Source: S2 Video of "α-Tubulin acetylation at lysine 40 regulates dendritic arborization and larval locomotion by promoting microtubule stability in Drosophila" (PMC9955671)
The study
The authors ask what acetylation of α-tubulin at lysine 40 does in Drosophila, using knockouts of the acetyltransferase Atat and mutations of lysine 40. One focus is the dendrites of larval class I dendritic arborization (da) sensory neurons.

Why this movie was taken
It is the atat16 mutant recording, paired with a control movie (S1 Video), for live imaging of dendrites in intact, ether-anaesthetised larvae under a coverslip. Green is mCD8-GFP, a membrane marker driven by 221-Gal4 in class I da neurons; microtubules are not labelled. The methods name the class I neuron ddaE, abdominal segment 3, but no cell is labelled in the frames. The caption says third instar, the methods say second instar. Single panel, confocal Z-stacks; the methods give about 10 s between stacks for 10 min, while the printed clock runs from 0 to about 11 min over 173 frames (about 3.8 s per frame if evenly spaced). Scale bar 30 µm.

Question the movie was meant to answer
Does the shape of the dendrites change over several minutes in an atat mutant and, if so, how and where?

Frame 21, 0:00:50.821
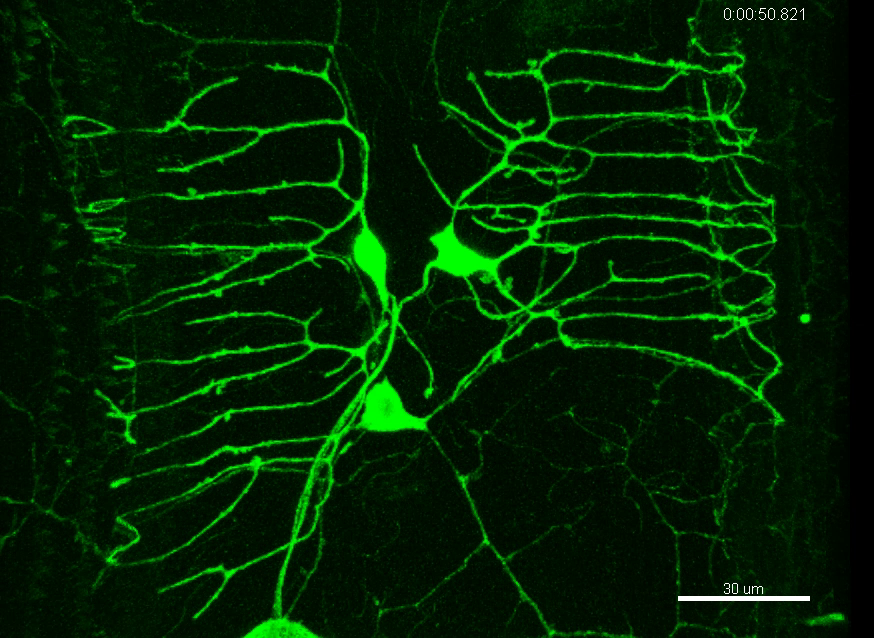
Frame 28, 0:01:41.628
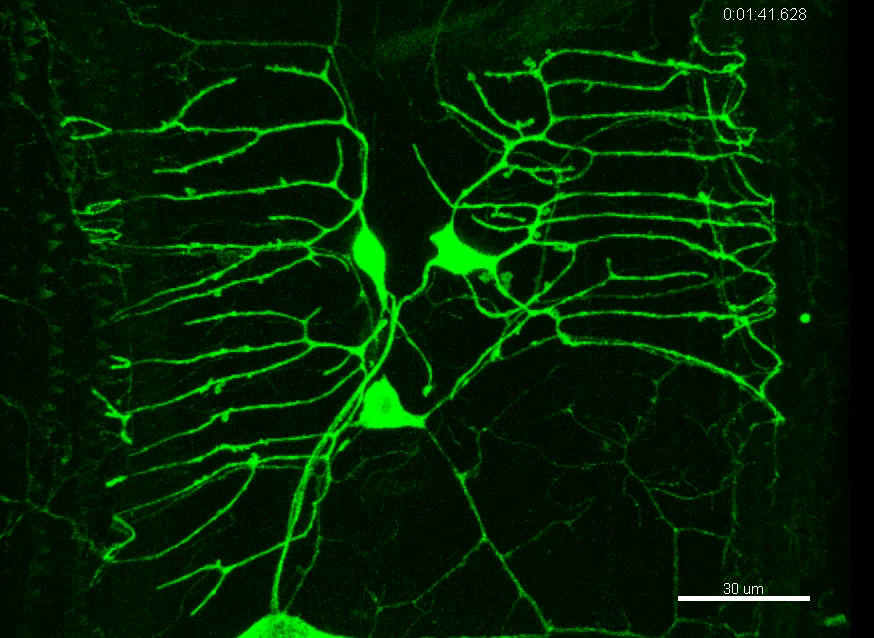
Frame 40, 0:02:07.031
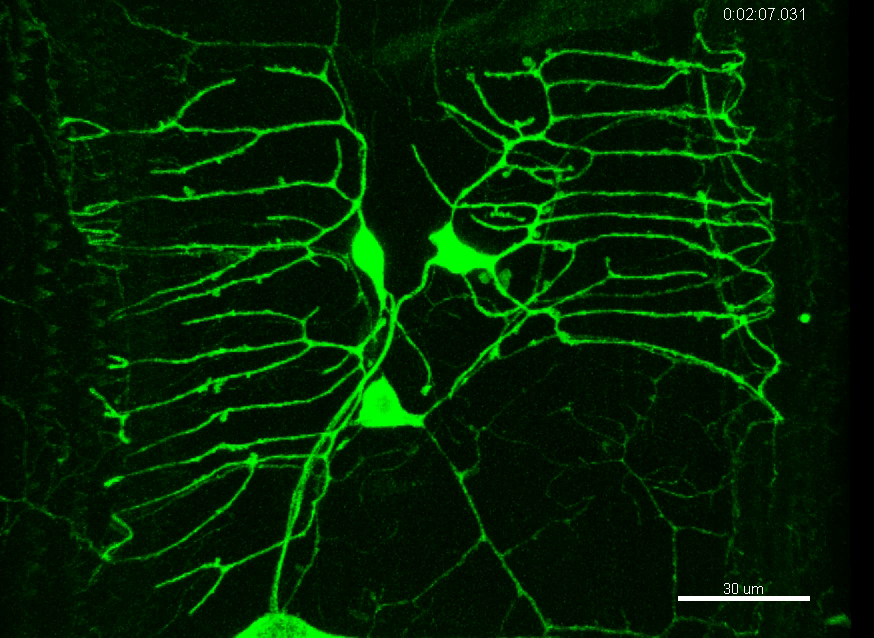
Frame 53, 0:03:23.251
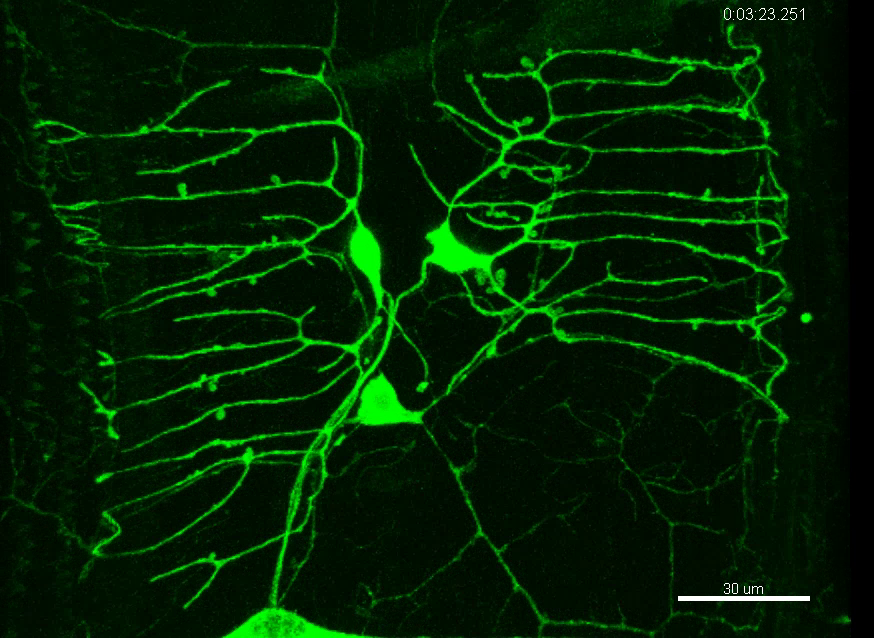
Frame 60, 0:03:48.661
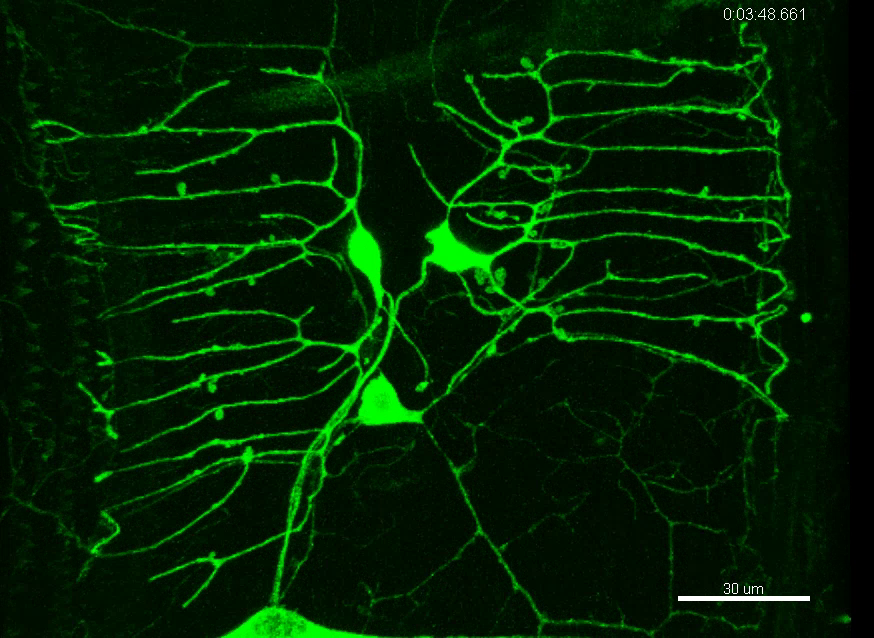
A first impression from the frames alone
Swellings seem to fill at a nearly constant volume rate, whether they start early or late. The widths in the notes rise ever more slowly, as a sphere filled at a steady rate would. For the early left-hand swelling (about 1.7 µm at 3:23, 1.9 at 4:14, 2.3 at 6:46, 2.5 at 8:02, 2.8 at 10:09), width cubed rises almost linearly with time from about 0:50, whereas width squared does not. The late right-hand swelling (about 1.5, 1.7, 1.9 and 2.2 µm between 8:02 and 10:09) also gives a roughly straight line in width cubed, but steeper. Assuming spheres, inflow is about 0.02 and 0.03 µm³ per second. This is inference from hand-read widths near the resolution limit. If it holds, inflow is set locally and barely slows as the swelling grows, which fits steady fluid or cytoplasm entry better than a fast pressure bleb that inflates and stops.

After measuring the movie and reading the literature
Mutant dendrite swellings grow, without one shared law
In this one mutant larva, small swellings on nerve-cell dendrites grow over minutes, but of nine that could be measured, four slow down significantly, two gain volume steadily, and three are too poorly resolved to tell, so a general rule of filling at constant volume rate is not shown.

The claim that side swellings fill at a nearly constant volume rate is not supported as a rule. On the first reader's own widths, width cubed is the least straight power for both swellings, and it wins only by forcing zero width at 0:50. In my measurements, 4 of 9 swellings gain volume significantly more slowly with time over their full usable range; 2 of 9 (L3, R7) gain it steadily with good power against a plateau; 3 of 9 pass only because the test is weak.

One result speaks for the finding and must be weighed. When early stacks are dropped, none of the 9 slows significantly at half-maximum. Those early stacks are the least reliable: a simulated membrane shell beside a dendrite reads about 0.3 µm too wide and cannot be sized below about 1 µm. But dropping them also discards the phase in which growth laws differ. The honest result is therefore that no shared law is demonstrated, not that constant filling is disproved at each site.

The growth is real. The movie holds 27 distinct stacks, 25.4 s apart. Revolved volume rises in 9 of 9 fitted swellings, a static dot stays at 2.26 ± 0.05 µm, and the control stays quiet. A fixed-threshold area, biased down by fading, is weaker: in the last 14 stacks 6 of 15 swellings rise, 7 are flat and 2 fall slightly. Steady growth of every swelling to the end is thus not shown either. Rates differ among seven swellings, from about 0.003 to 0.021 µm³/s, which agrees with the reader's order of magnitude and with rates set locally.

Mechanism is untested. Volume assumes rotation symmetry, depth is unseen, some knobs are lobed, and only one mutant animal was filmed. L3 and R7 argue against a bleb that inflates and stops within about 200 s, whereas L1 and R2 level off in width. Area-limited growth cannot be separated from volume-limited growth: power was 0.04 to 0.73. Membrane signal keeps pace with inferred area in L3 but dilutes in L2.

The source paper already says that the protrusions gain size and shows 0, 5 and 10 min; it plots only how many animals have them. Figures 4 and 5 and the supplement add no kinetics. The nearest general account opened is a review of bleb expansion. What is left as new is a set of uneven growth curves from one larva. Original Z-stacks, a cytosolic marker and osmotic tests would be needed.

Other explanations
1. Constant volume rate at every site (the finding). For: L3, R7 volumes; late stacks in 9 of 9. Against: 4 of 9 slow over the full range; the reader's widths fit w² better. About 0.12.
2. Area-limited growth (width squared linear). For: the reader's left widths (R² 0.9991), R7 width exponent 1.75, L3 membrane signal. Against: L1 width exponent 3.75-6.25; it predicts upward volume curvature, seen significantly in 0 of 9 at half-maximum. Power to tell it from 1 was 0.04-0.73, so it is not excluded. About 0.12 as a common law.
3. Bleb that inflates and stops. For: L1, R2 width plateaus; 7 of 15 flat in late fixed-threshold area. Against: L3 and R7 volumes stay straight with power 1.00 against a 200 s plateau. About 0.25 for some swellings; excluded for those two at that time constant.
4. Artefact of drift, focus or fading for growth itself. Against: fixed sites, stable dot, quiet control. Below 0.05. But early widths, and the late area decline, are affected by blur, crossing dendrites and fading.
5. Ether or coverslip pressure as trigger in a sensitised mutant. Both are in the methods; untested, cannot tell.

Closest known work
Nearest: PMC9955671 (opened), same swellings and movie, growth stated. New beyond it: only the measured, uneven size-time curves in one animal, without an established law. PMC3989058 (opened): review of pressure-driven blebs, membrane supply as a possible brake, cortex regrowth as a possible stall; same general physics, other cells, no neuronal growth curves in the passages read. PMC5769580 (keyword passages only): alpha-tubulin K40 mutants in class IV da neurons, dendrite branching; no bleb or swelling passage found. PMC12699424 (opened, 2,881 characters available, no match): bleb expansion model, migrating cells. PMC13083957 (abstract opening only): osmotic CaMKII-dependent bleb expansion, not neuronal dendrites. PMC7339229 (abstract opening only): microtubule-depolymerising drugs cause blebbing in endothelial cells.

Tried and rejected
Tests the claim needs: straight volume-time curves (run; 4 of 9 slow over the full range); late stacks only (run; 0 of 9 slow at half-maximum); power (run; useful in 2 of the 5 that pass); other thresholds (run: L1 and L2 slow at all three, R6 at all three, R2 at 40 and 50% but not 60%). Not possible here: 3D volume, cytosolic marker, osmotic or pressure change, second mutant animal. The first calibrated fit crashed because the calibration is not monotonic below 1 µm and was redone on later stacks. R3, R4, R2 and R6 early stacks were excluded for crossing dendrites or absent swellings. Widths are not monotonic: L2 dips from 2.32 to 1.89 µm before its width-fit window, and R2 and R4 also dip. R1, R5, R8, R9, L5, L6 have only the area measure. My first draft said that none of 15 retracts; the area measure gives 2 slight falls, so this is withdrawn. A check produced no result. Global spot counts rejected as swelling counts. Which swelling the reader measured is uncertain.

